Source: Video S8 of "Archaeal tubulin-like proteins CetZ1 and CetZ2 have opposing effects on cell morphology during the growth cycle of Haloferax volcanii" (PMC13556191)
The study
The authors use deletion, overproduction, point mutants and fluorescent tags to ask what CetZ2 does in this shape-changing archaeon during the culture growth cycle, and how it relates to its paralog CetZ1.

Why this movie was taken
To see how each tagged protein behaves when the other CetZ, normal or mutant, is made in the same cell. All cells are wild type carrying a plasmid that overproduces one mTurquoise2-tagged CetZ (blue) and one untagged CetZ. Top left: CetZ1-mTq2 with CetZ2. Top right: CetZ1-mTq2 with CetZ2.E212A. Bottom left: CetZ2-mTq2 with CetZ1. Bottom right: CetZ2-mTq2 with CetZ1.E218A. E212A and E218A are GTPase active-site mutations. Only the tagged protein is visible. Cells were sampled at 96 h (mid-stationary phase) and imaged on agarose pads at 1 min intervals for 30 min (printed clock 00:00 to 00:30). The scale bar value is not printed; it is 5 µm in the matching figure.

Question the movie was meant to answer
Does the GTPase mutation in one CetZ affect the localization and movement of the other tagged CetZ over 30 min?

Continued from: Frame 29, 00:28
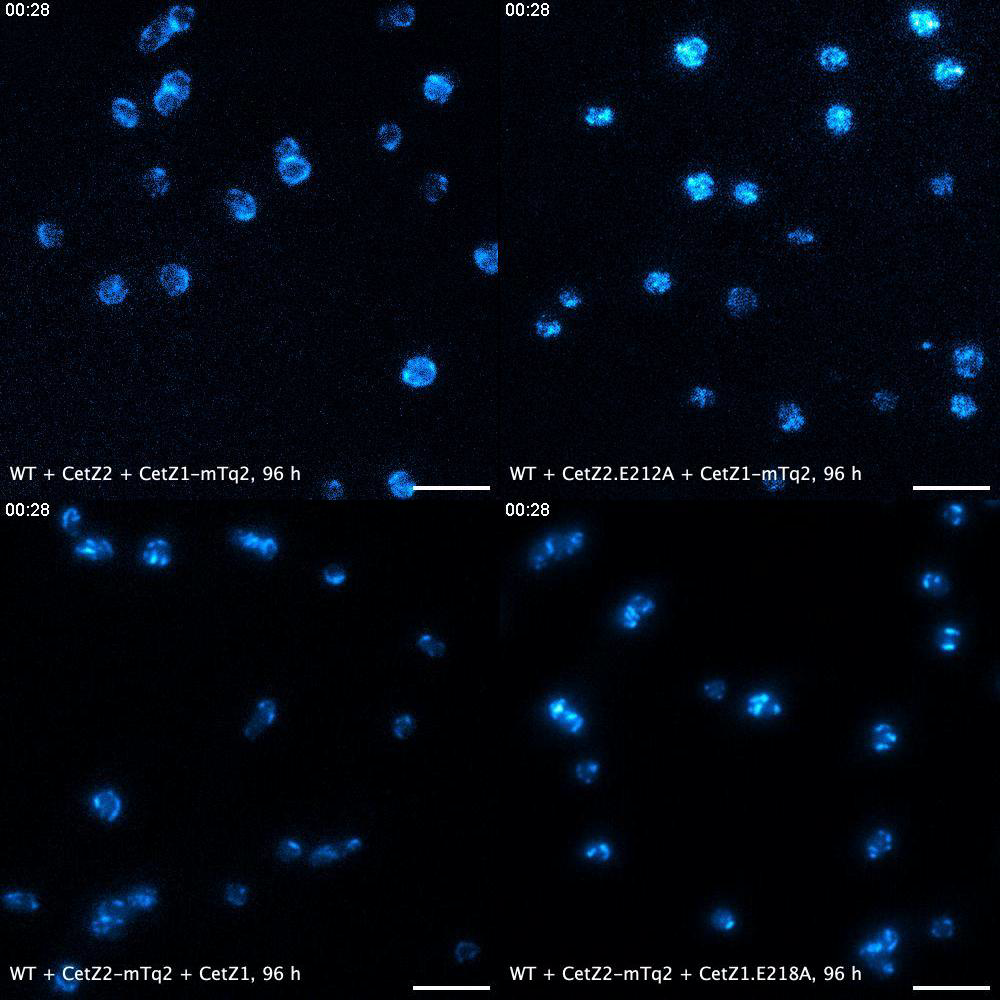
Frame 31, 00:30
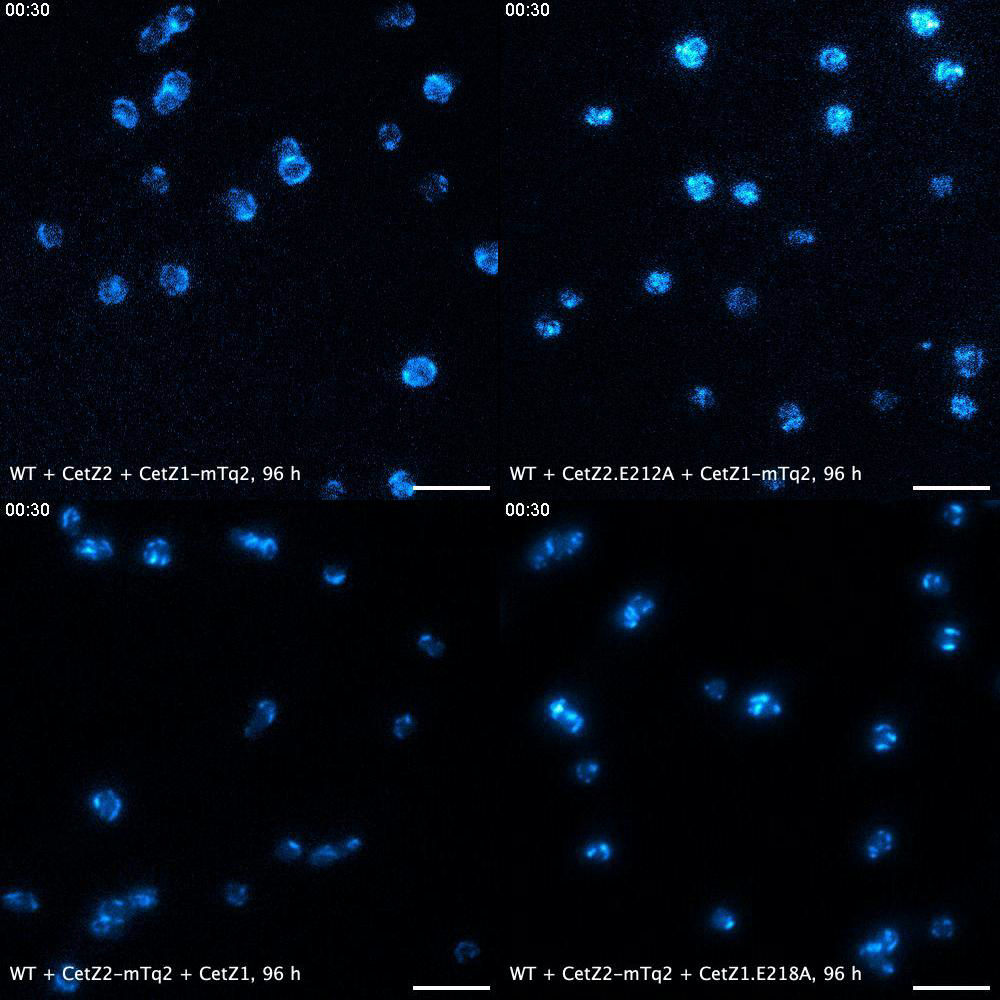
Over the last two minutes little changes in any strain, as expected for so short an interval and for the slower CetZ2 remodelling late in the movie. With normal CetZ1, the isolated round cell keeps its heavy bar and opposite arc, and the elongated cell keeps its pieces at one end. With CetZ1.E218A, every main CetZ2 bar keeps its place. With normal CetZ2, CetZ1-mTq2 keeps its rims and crescents, including the band between two touching cells that was there from the start. With CetZ2.E212A, clusters hold. The large disc's early rim changes were real, since they exceeded its flicker then, but its late ones do not.

So over 30 min, the mutations do not abolish localization of the partner CetZ but strongly reduce its visible movement, to a similar degree for both proteins. The typical cell's final pattern correlates with its own start at about 0.76 for CetZ2 beside normal CetZ1 but 0.97 beside the mutant, and at about 0.69 against 0.96 for CetZ1. GTP turnover in one paralog therefore seems to influence the other's dynamics, probably through shared assemblies or envelope sites. Direct binding and subunit exchange within stationary structures would need separate tests, such as interaction assays and photobleaching recovery.

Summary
CetZ1 and CetZ2 are tubulin-family proteins that form envelope-associated structures; their subunit turnover probably depends on GTP hydrolysis. At 00:00, CetZ1-mTq2 forms many patches over a diffuse pool, while CetZ2-mTq2 is concentrated in a few bars or arcs. Beside normal CetZ2, CetZ1 keeps redistributing: a few cells become smoother by 00:08, while others form crescents from about 00:12 or nearly continuous rings by 00:20. Beside normal CetZ1, CetZ2 pieces lengthen, join and split. The elongated cell builds a hook by 00:12 and breaks it by 00:16; the isolated round cell keeps a heavy bar on one side while pieces opposite it become one arc by 00:24. CetZ2 change is fastest in the first 8 min and about six times slower after 00:24. Partners carrying the GTPase mutations leave the structures in place but hold them from the start. Cell outlines barely change, so this is internal remodelling. A mutant subunit probably stalls a shared assembly or occupies a shared site, acting despite the native proteins.

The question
Yes for movement: each mutant strongly reduces visible movement of the other CetZ, to a similar degree. Over 30 min a typical cell's pattern correlates with its own start at 0.76 for CetZ2 beside normal CetZ1 against 0.97 beside CetZ1.E218A, and at 0.69 for CetZ1 beside normal CetZ2 against 0.96 beside CetZ2.E212A. Two or three dim cells beside CetZ2.E212A, chiefly the large disc, are exceptions, and late frames there are too noisy to judge fine change. Localization is answered only partly: neither mutant prevents assembly at the envelope, though CetZ2 bars may be blunter. One field per condition (14–19 cells), unseen partner levels and possible differences in culture state limit the conclusion. The last matters because, in the study's growth-stage movie, CetZ2-mTq2 without a mutant partner is mobile at 96 h but almost still at 72 and 120 h. Direct interaction and the GTPase mechanism remain inferred.

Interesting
1. The two dependencies may not be symmetrical. In the study's companion movies at 96 h, CetZ2-mTq2 in cells lacking CetZ1 forms spots that hardly move, whereas CetZ1-mTq2 in cells lacking CetZ2 moves freely. CetZ2 thus seems to need active CetZ1 to move, so CetZ1.E218A stops CetZ2 much as CetZ1 loss does, though bars remain. CetZ2.E212A must instead actively hold CetZ1, since losing CetZ2 does not. Fairly sure of the movements, less of the mechanism; test by titrating each mutant and by photobleaching.

2. CetZ2 beside overproduced normal CetZ1 remodels much less after about 00:20. CetZ2-mTq2 made without extra CetZ1 slows little over 30 min in one companion movie and about twofold in another. Excess CetZ1 may let CetZ2 settle into steadier arcs, or energy may fall or light damage accumulate. Sure of the slowing, unsure of the cause; test with lower light dose, pad time controls and GTP measurements.

3. Stable and moving CetZ2 assemblies coexist in one cell beside normal CetZ1. In the isolated round cell a bar stays at the same side from the start, shortening to a heavy bar by about 00:08, while the opposite side changes; in the large clustered cell a branched junction lasts all 30 min as arms and arcs change around it. Bundling or anchoring may differ locally. Moderately sure; test with photobleaching of single structures and faster three-dimensional imaging.

